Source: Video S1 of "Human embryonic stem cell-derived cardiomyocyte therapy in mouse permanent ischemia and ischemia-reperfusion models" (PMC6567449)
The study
The authors make cardiomyocytes from a human embryonic stem cell line (ESC-Rep) carrying three reporter genes (GFP, HSV thymidine kinase, firefly luciferase), inject them into mouse hearts after permanent or temporary coronary artery ligation, and compare the outcomes.

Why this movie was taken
It is part of the basic characterisation of the cells in the dish, before any transplantation. Cells were differentiated with CHIR99021 (days 0-2) and Wnt-C59 (days 4-6), then purified in glucose-free medium with lactate and replated. The caption says "day 20 after purification"; whether this is day 20 of differentiation or 20 days after purification is unclear. No drug treatment or stimulation is mentioned. Single panel, 30 frames, 800 by 600 pixels; it appears to be transmitted light (phase-contrast-like), with no fluorescent marker evident. No clock or scale bar is printed; frame interval and magnification are not stated.

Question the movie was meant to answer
Do the purified cells show functional behaviour of cardiomyocytes in culture; is there any movement, and if so, where and with what timing?

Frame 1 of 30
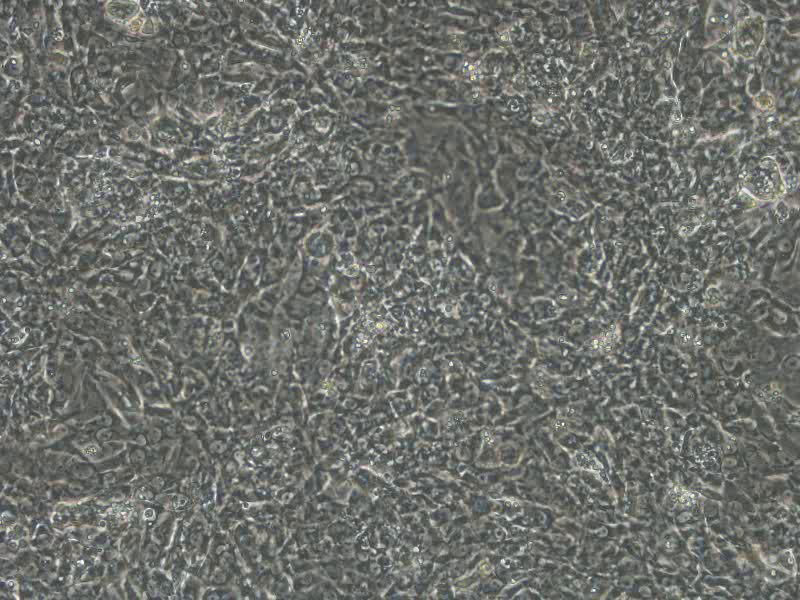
The cells are human embryonic stem cell-derived cardiomyocytes, replated after lactate selection, and they have formed a nearly continuous sheet. Small, tightly packed cells fill most of it, outlined by phase-bright borders. Between them lie thinner patches where flat, spread cells show round nuclei, and some cells are elongated. These flat cells could be well-spread cardiomyocytes or non-myocytes that survived purification; without a marker, shape cannot decide. The bright granular clusters are probably dying cells or remnants from selection and replating.

Lactate selection works because cardiomyocytes can convert lactate to pyruvate and oxidise it in mitochondria, while most other cells starve without glucose. In other work, such immature cardiomyocytes fire without a stimulus, through pacemaker currents and spontaneous calcium release from the sarcoplasmic reticulum. Each action potential lets calcium in through L-type channels, triggering further release that makes the sarcomeres shorten; gap junctions carry the excitation to neighbours.

The movie therefore asks whether this unstimulated sheet beats, and whether its cells shorten together, in sequence or in isolated patches. The close contacts make coupling possible but do not prove it. One frame cannot show whether the sheet is relaxed or contracted, so it serves only as a positional reference.

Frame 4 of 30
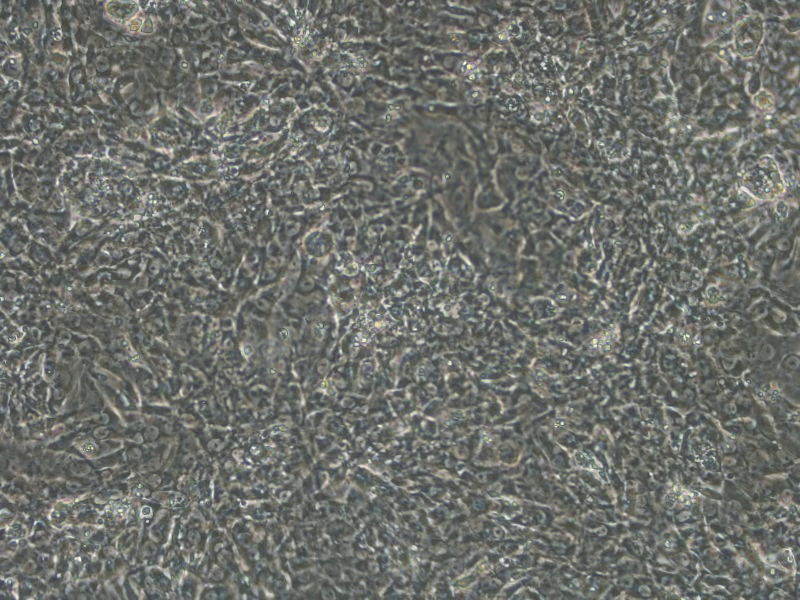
The sheet starts to contract. It rests through frame 2. At frame 3 packed cells along one side margin begin to slide, and at frame 4 the movement takes in the neighbouring thin patch, with its spindle-shaped cells, granule-bearing flat cell and the small round cell beside it. These cells shift obliquely outward, toward their own margin, by about a third of the round cell's width. The large granular cell near the opposite margin has only just begun to move, and the thin patch in the middle barely moves.

This is strain inside the tissue, not drift of the dish: packed cells on the leading side draw together, losing about 3% of their area, while the spindle-shaped cells between contracting groups are stretched by 2 to 3%. In other work, calcium entering through L-type channels and released from the sarcoplasmic reticulum drives such transients in these immature myocytes (PMC3069979); it would let myosin pull on actin, with junctions passing the force on. The stretched cells need not be shortening themselves. Recoil to the starting layout would make this a beat.

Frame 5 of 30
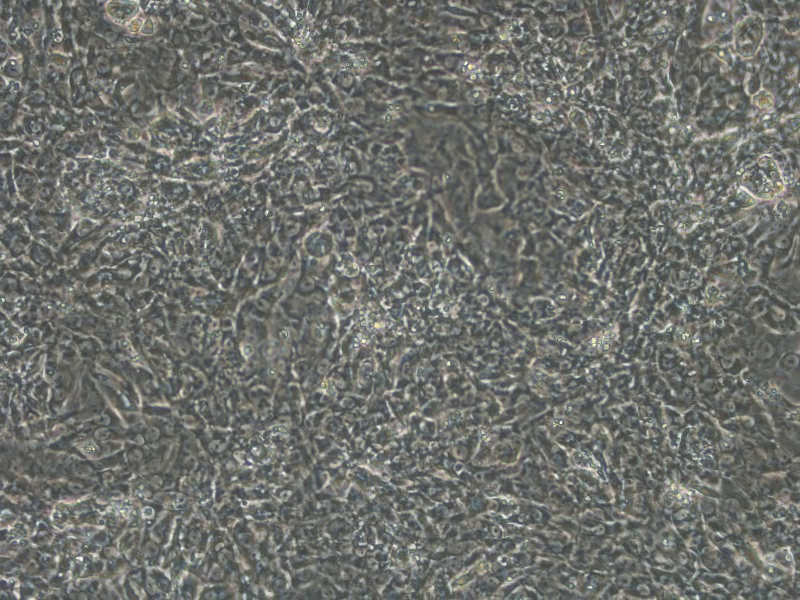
The contraction reaches the far side of the sheet while the side that led it is already letting go. The large granular cell, the flat cells near its margin and the granules in the packed tissue below take their biggest step now, inward from their margin. The granule-bearing flat cell and the small round cell, which moved first, have turned back toward where they began. Regions of one sheet are therefore about one frame apart in phase, which movement of the dish could not produce.

Packed myocytes are the likely force source: several packed groups have now lost about 3 to 5% of their area, whereas the thin patch in the middle has been stretched by nearly 2%, as a soft region between pullers would be. The staggered timing could reflect conduction through gap junctions, or delays in how force builds and spreads. In other stem cell-derived sheets, excitation ran one way while contraction began at several sites (PMC7511828), so the order of movement does not locate a pacemaker.

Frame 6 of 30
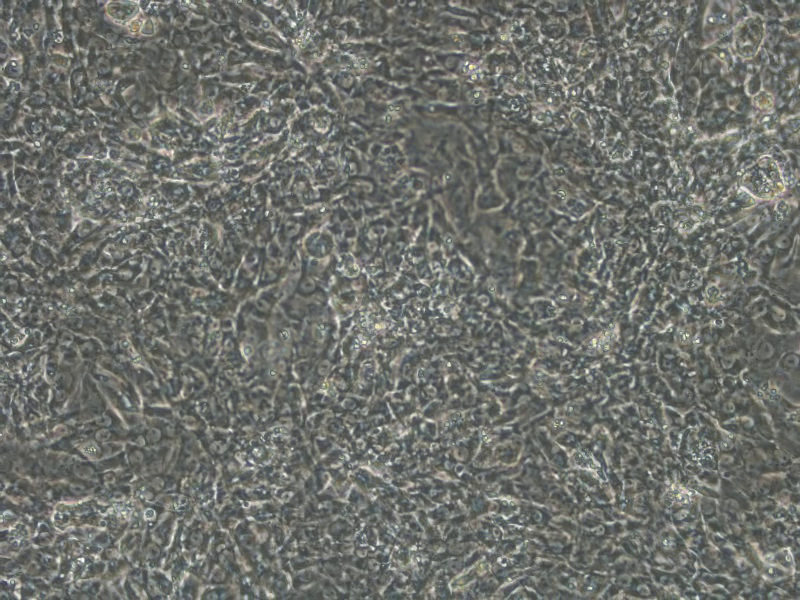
The sheet is at about its greatest shortening overall, while the side that contracted first is clearly relaxing. The small round cell has come back almost to its starting place and the granule-bearing flat cell has covered about half the way, whereas the large granular cell and the tissue below it stay near their furthest displacement. The most strongly drawn-in packed group is now about 5% smaller in area than at rest, other packed groups about 3 to 4%, and the middle thin patch is stretched by about 2%.

In the leading cells, SERCA and the sodium-calcium exchanger are probably lowering calcium, so that cross-bridges detach and stretched junctions and matrix restore spacing. Dependence of these transients on SERCA has been shown in other stem cell-derived myocytes (PMC3069979). The later groups are still contracted and may be pulling the released cells inward, so the return need not be purely elastic. Return of the far side as well would complete the beat.

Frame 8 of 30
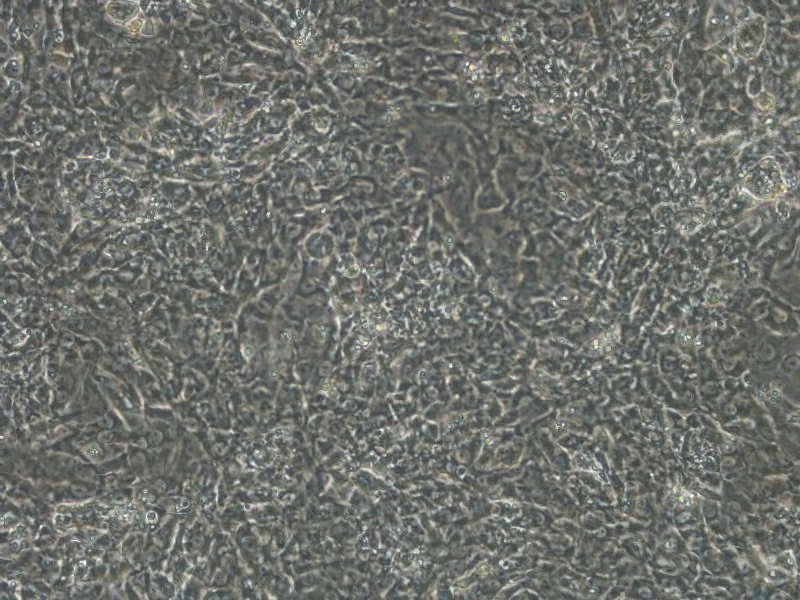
The sheet relaxes. The small round cell and the granule-bearing flat cell travel back into the sheet and go past their starting places, the round cell by about a third of its width. The large granular cell and the cells near the opposite margin now also return. Packed groups re-expand: the one most drawn in has regained over half of its lost area, while packed tissue in the lower middle remains about 3% smaller than at rest.

That uneven recovery can explain the overshoot. The leading side has let go, but its neighbours are still shortened and probably drag the slack cells toward them, so the cells pass beyond their resting places. A passive spring alone would be expected to stop near rest in such a wet, adherent layer. Falling calcium and detaching cross-bridges would account for the release, with differences in activation time or calcium clearance between groups setting the order. Settling to the original layout is the remaining step.

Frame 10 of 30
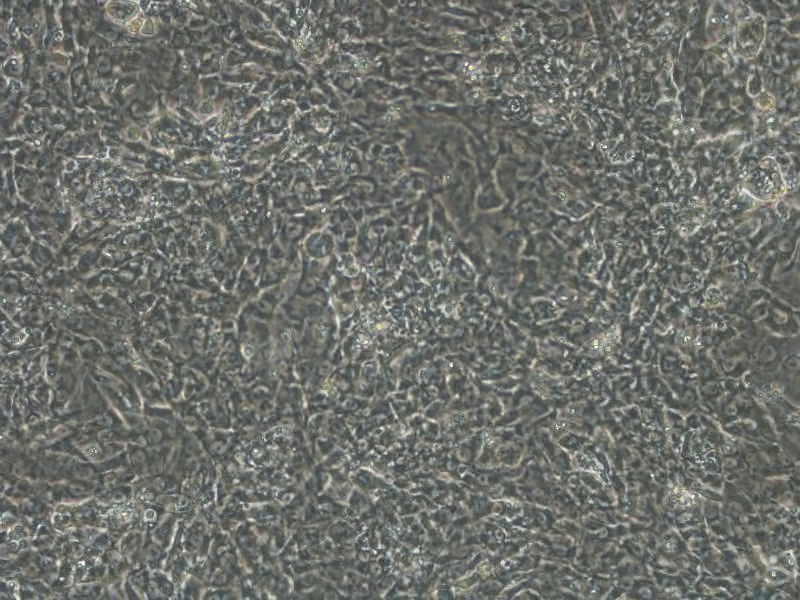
The sheet is finishing its relaxation and settling toward rest. The small round cell, which had overshot, slips back by more than half of that distance, and the packed cells around it move the same way. The large granular cell is almost home. Packed groups are now within about 1% of their resting area, and the stretch of the middle thin patch has largely gone.

Overshot cells come back just as the late-contracting tissue lets go, as expected if that tissue had been holding them out of place. Cytosolic calcium has probably fallen close to its diastolic level in most myocytes, leaving few cross-bridges cycling and cell spacing set by passive tension in cytoskeleton, junctions and matrix. Movement outward and back by cells that keep their neighbours amounts to a nearly complete beat without any stated stimulus. One beat cannot show a rhythm; the next contraction should involve the same cells in the same order.

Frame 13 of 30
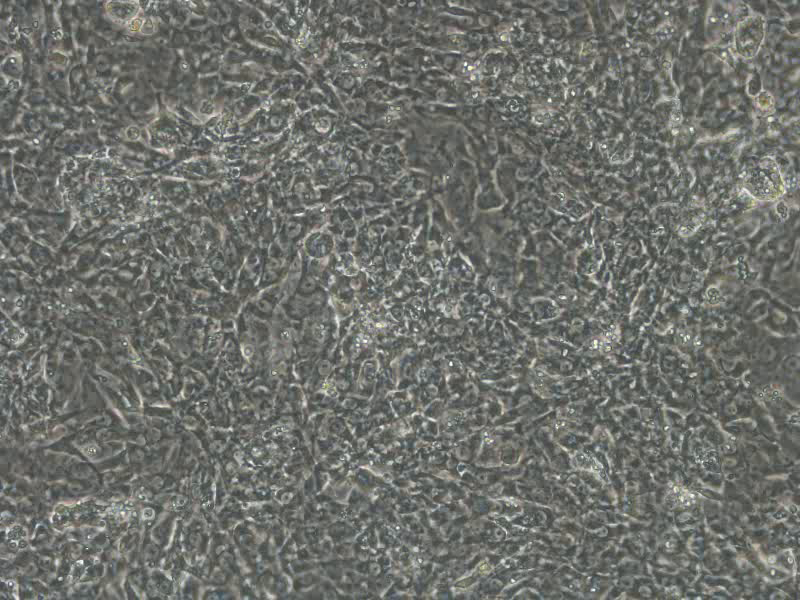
The sheet completes its first beat and rests. By frames 11 and 12 the packed cells, the small round cell, the granule-bearing flat cell and the large granular cell are back in the layout of the opening frames, with packed groups at their resting area. The shortening and stretching were therefore fully reversible, as in contraction and relaxation and unlike migration or slow drift. At frame 13 cells along the margin that led the first beat shift very slightly outward, which may be the start of another contraction.

The rest lasts only about two frames, far shorter than the movement. In other work, immature myocytes have little inward-rectifier potassium current and so are depolarised and spontaneously active (PMC10751953); slow depolarisation toward threshold probably fills this pause, though it produces no movement to see. Some packed tissue softens while the middle thin patch becomes crisper, without any change in cell spacing, so this is a focus shift.

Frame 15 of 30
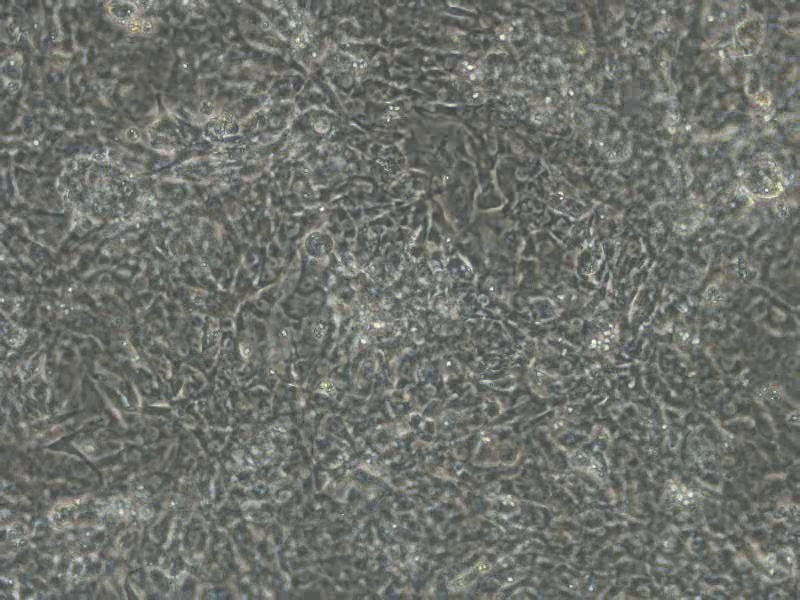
The sheet contracts a second time, about ten frames after the first contraction began. The same margin leads: the spindle-shaped cells, the granule-bearing flat cell and the small round cell move obliquely outward at frame 14, and by frame 15 the large granular cell and the far side are moving inward. Packed groups draw together again, by nearly 5% of their area where shortening is strongest, and the spindle-shaped cells are again stretched by 2 to 3%. The granule-bearing flat cell stays displaced at frame 15 while the small round cell has begun to turn back.

Repetition of the same pattern, in the same order and without a stated stimulus, makes spontaneous beating the best reading. A new action potential has probably raised calcium and restarted cross-bridge cycling, with junctions linking the groups. Most of the field also blurs during this contraction. Thickening myocytes could contribute, but the first contraction brought no such blur, so a change of focus is likelier.

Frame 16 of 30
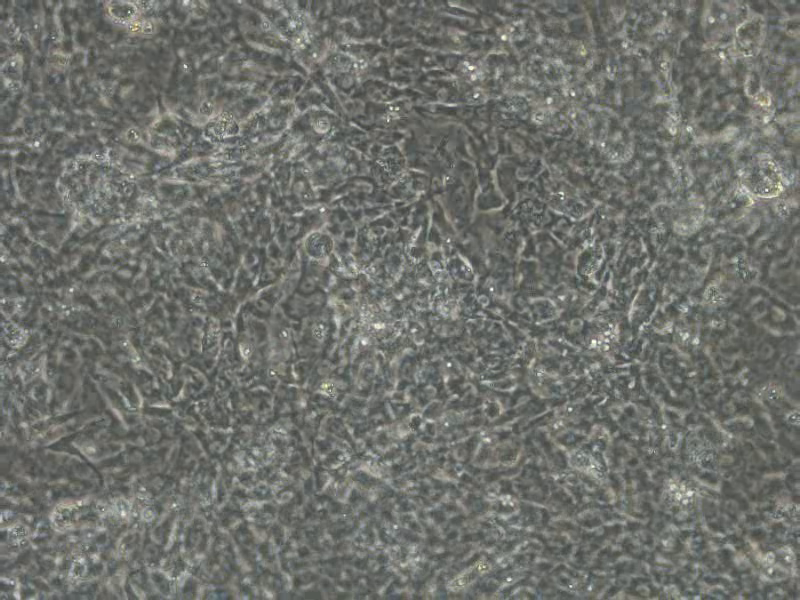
The second contraction passes to the far side of the sheet while the leading side recoils. The small round cell moves inward almost to its resting place and the granule-bearing flat cell follows, whereas granules in the packed tissue near the opposite margin are carried further from theirs. Packed groups are close to their greatest shortening, about 4 to 5% smaller in area, and the middle thin patch is stretched by about 2%, as at the same stage of the first beat.

Leading myocytes are probably already clearing calcium while later groups still have many cross-bridges attached. The lag of about one frame has now repeated, so it belongs to how this sheet is activated or mechanically linked and is not a chance irregularity. Conduction through gap junctions is a plausible cause; slower force development in the later groups could give the same delay. The field is still losing focus, but the displacements are too large and too well ordered to come from blur.

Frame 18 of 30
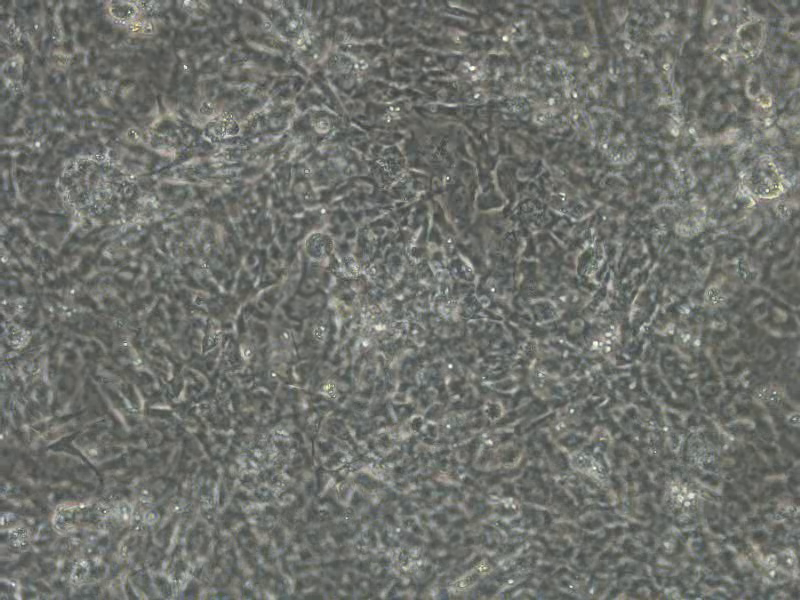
The sheet relaxes from its second contraction. The small round cell, the granule-bearing flat cell and the tissue around them move back into the sheet and pass their resting places, the round cell again by about a third of its width. Packed granules near the opposite margin travel back the same way and are nearly home. The strongest packed group has regained part of its area, while packed tissue in the lower middle remains nearly 4% smaller than at rest.

This is the same release and overshoot as at frames 6 to 8. It is not a new pull: falling calcium is probably freeing cross-bridges on the leading side, and neighbours still shortened draw the slack cells past their resting places. The field is at its softest, with rounded bodies and dark thin processes coming into view, so the focal plane probably lies at another height in an uneven culture. The movement can still be followed because many cells make it together.

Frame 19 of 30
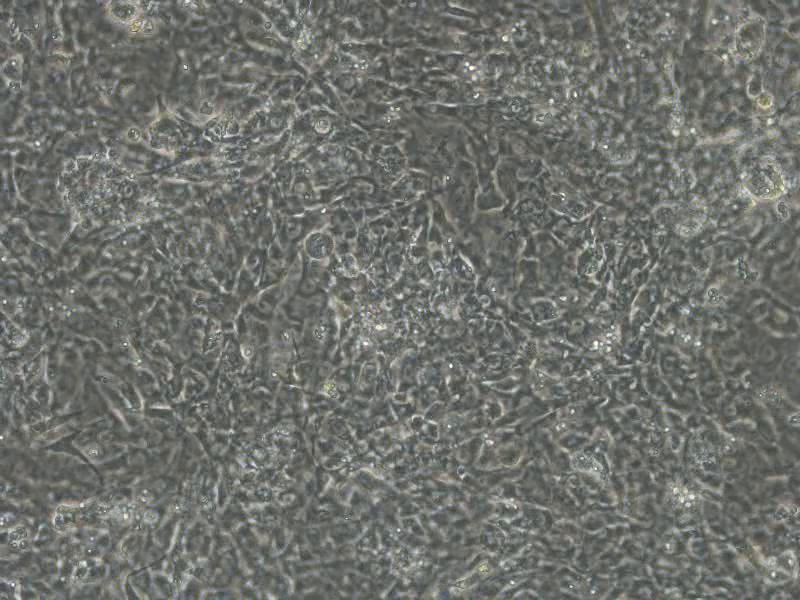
The sheet keeps relaxing, now more slowly. The small round cell begins to slip back from its overshoot, and the flat cells near the opposite margin complete most of their return. Packed groups expand further and are 1 to 2.5% smaller than at rest, with the lower middle still the slowest to recover. The middle thin patch loses part of its stretch.

The last contracted groups are probably lowering their calcium, so the inward drag on the overshot cells is fading and passive tension in junctions, cytoskeleton and matrix is taking over. Slower recovery in one region could mean later activation, slower calcium clearance or a stiffer surrounding; tissue movement alone cannot separate these. Detail begins to return across the field, as expected if focus is being restored, and this happens while shortening fades smoothly, so blur and contraction follow different courses.

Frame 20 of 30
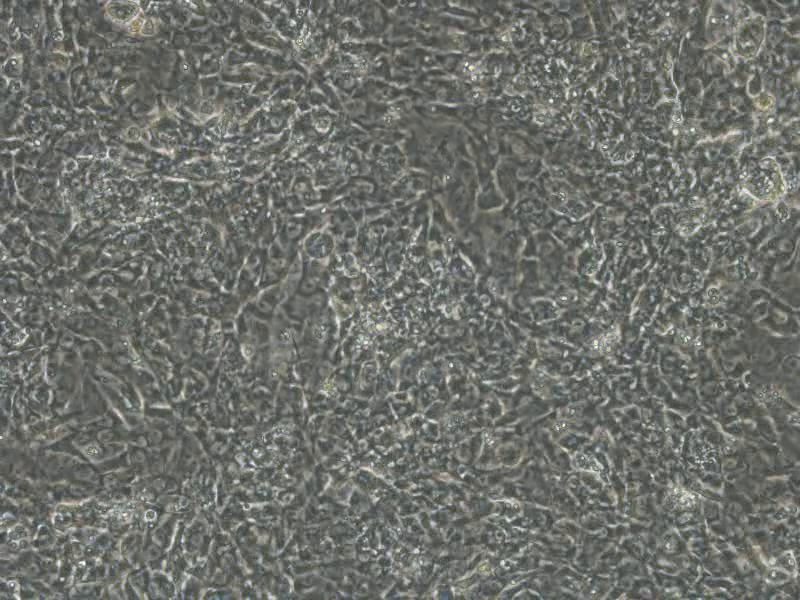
The sheet is close to the end of its second relaxation. The small round cell and the packed cells around it slip further back from their overshoot toward their resting places, the large granular cell is home, and packed groups are within about 1% of their resting area. The middle thin patch has lost nearly all of its stretch.

As at frame 10 of the first beat, overshot cells return while the last shortened tissue recovers. Most myocytes have probably brought calcium near its diastolic level, and the remaining movement is passive settling with little new cross-bridge force. Cell borders sharpen strongly over the packed tissue in this frame without cells converging, so focus has been restored; it is not a sign of thickening. With two contractions of the same pattern about ten frames apart, a third would be expected to start soon if a steady pacemaker drives the sheet.

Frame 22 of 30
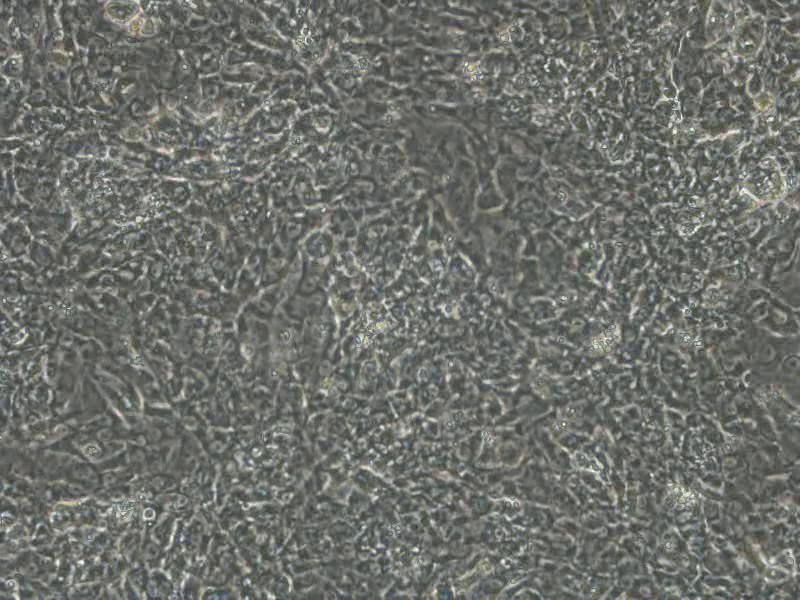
The sheet comes to rest after its second beat. Through frames 21 and 22 the small round cell and the packed cells beside it make the last part of their return, moving slightly outward toward their margin, and the granule-bearing flat cell stops in its resting place. Packed groups have regained their full area, and the layout matches the rest before the first contraction and the rest between the two beats.

The slight outward movement has the direction of a contraction, but no group of cells draws together during it, so it is settling from the overshoot and not a new pull. Two full cycles have restored the same arrangement, which shows elastic, reversible strain with little permanent rearrangement of cells. Calcium is probably at its diastolic level, while pacemaker current or spontaneous release brings the myocytes toward the next action potential; neither produces visible movement.

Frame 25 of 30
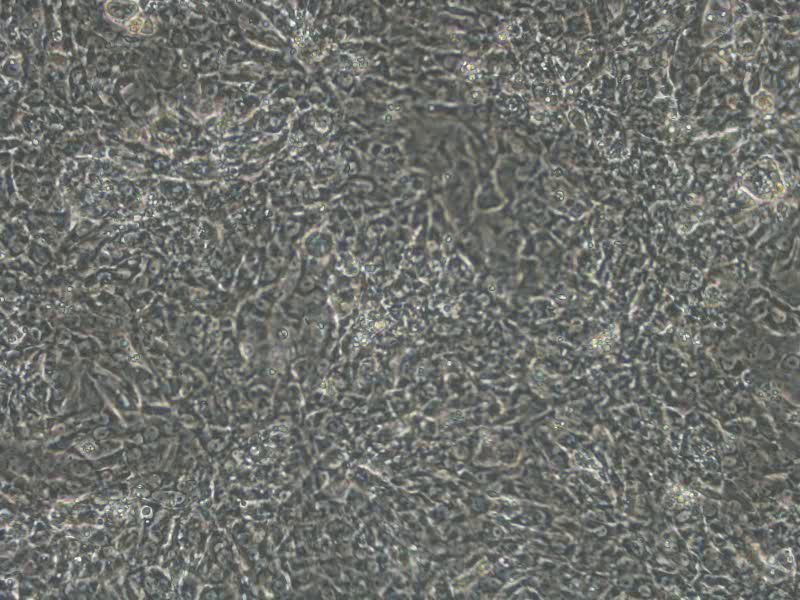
The sheet contracts a third time. It rests at frame 23; at frame 24 cells along the same leading margin begin to move, and at frame 25 the spindle-shaped cells, the granule-bearing flat cell and the small round cell reach their furthest outward displacement. The large granular cell and the far side are only starting to move inward. The leading packed group has lost about 3% of its area, packed tissue in the lower middle has not yet shortened, and the spindle-shaped cells are stretched by about 2.5%.

The onset falls about ten frames after the second, much as the second followed the first, so the beating is regular over this short record. A repeating spontaneous action potential, spreading through coupled myocytes, is the simplest cause. The leading side has now come first three times, which suggests a consistent activation path, perhaps from beyond that margin; differences in mechanical load could give the same order, so the pacemaker is still not located.

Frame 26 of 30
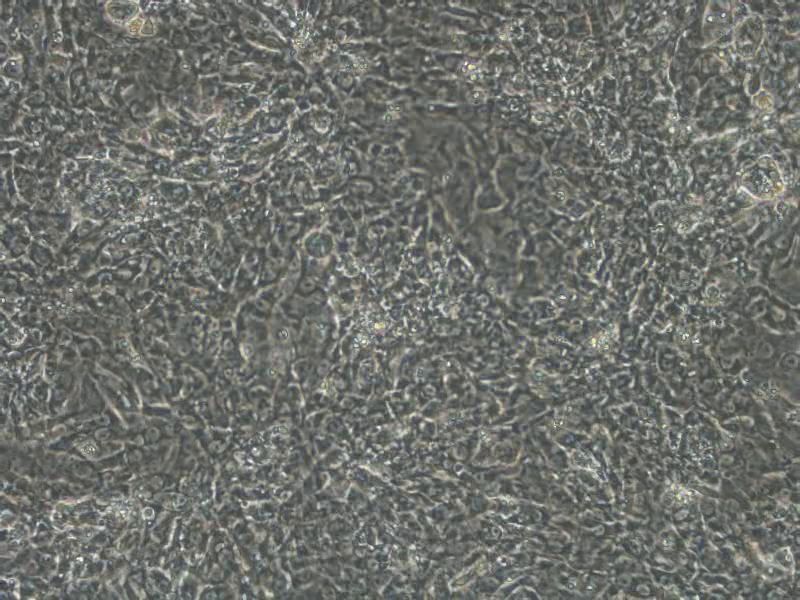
The third contraction crosses to the far side while the leading side recoils. The small round cell makes a clear step back, by about a fifth of its width, and the granule-bearing flat cell also returns. Packed granules near the opposite margin are carried a similar distance in the other direction, to their furthest displacement. Packed groups shorten further, to about 3 to 5% below their resting area, including the lower middle, which had not shortened one frame earlier. The middle thin patch is stretched by nearly 2%.

This hand-over is the one seen at frames 5 and 16. Leading myocytes are probably lowering calcium just as later groups reach their peak of cross-bridge force. Stretch of the middle patch at each contraction suggests it is softer or weaker than the packed tissue pulling on it, though its cells could still contract feebly. Opposite movements within one frame exclude a simple shift of the dish.

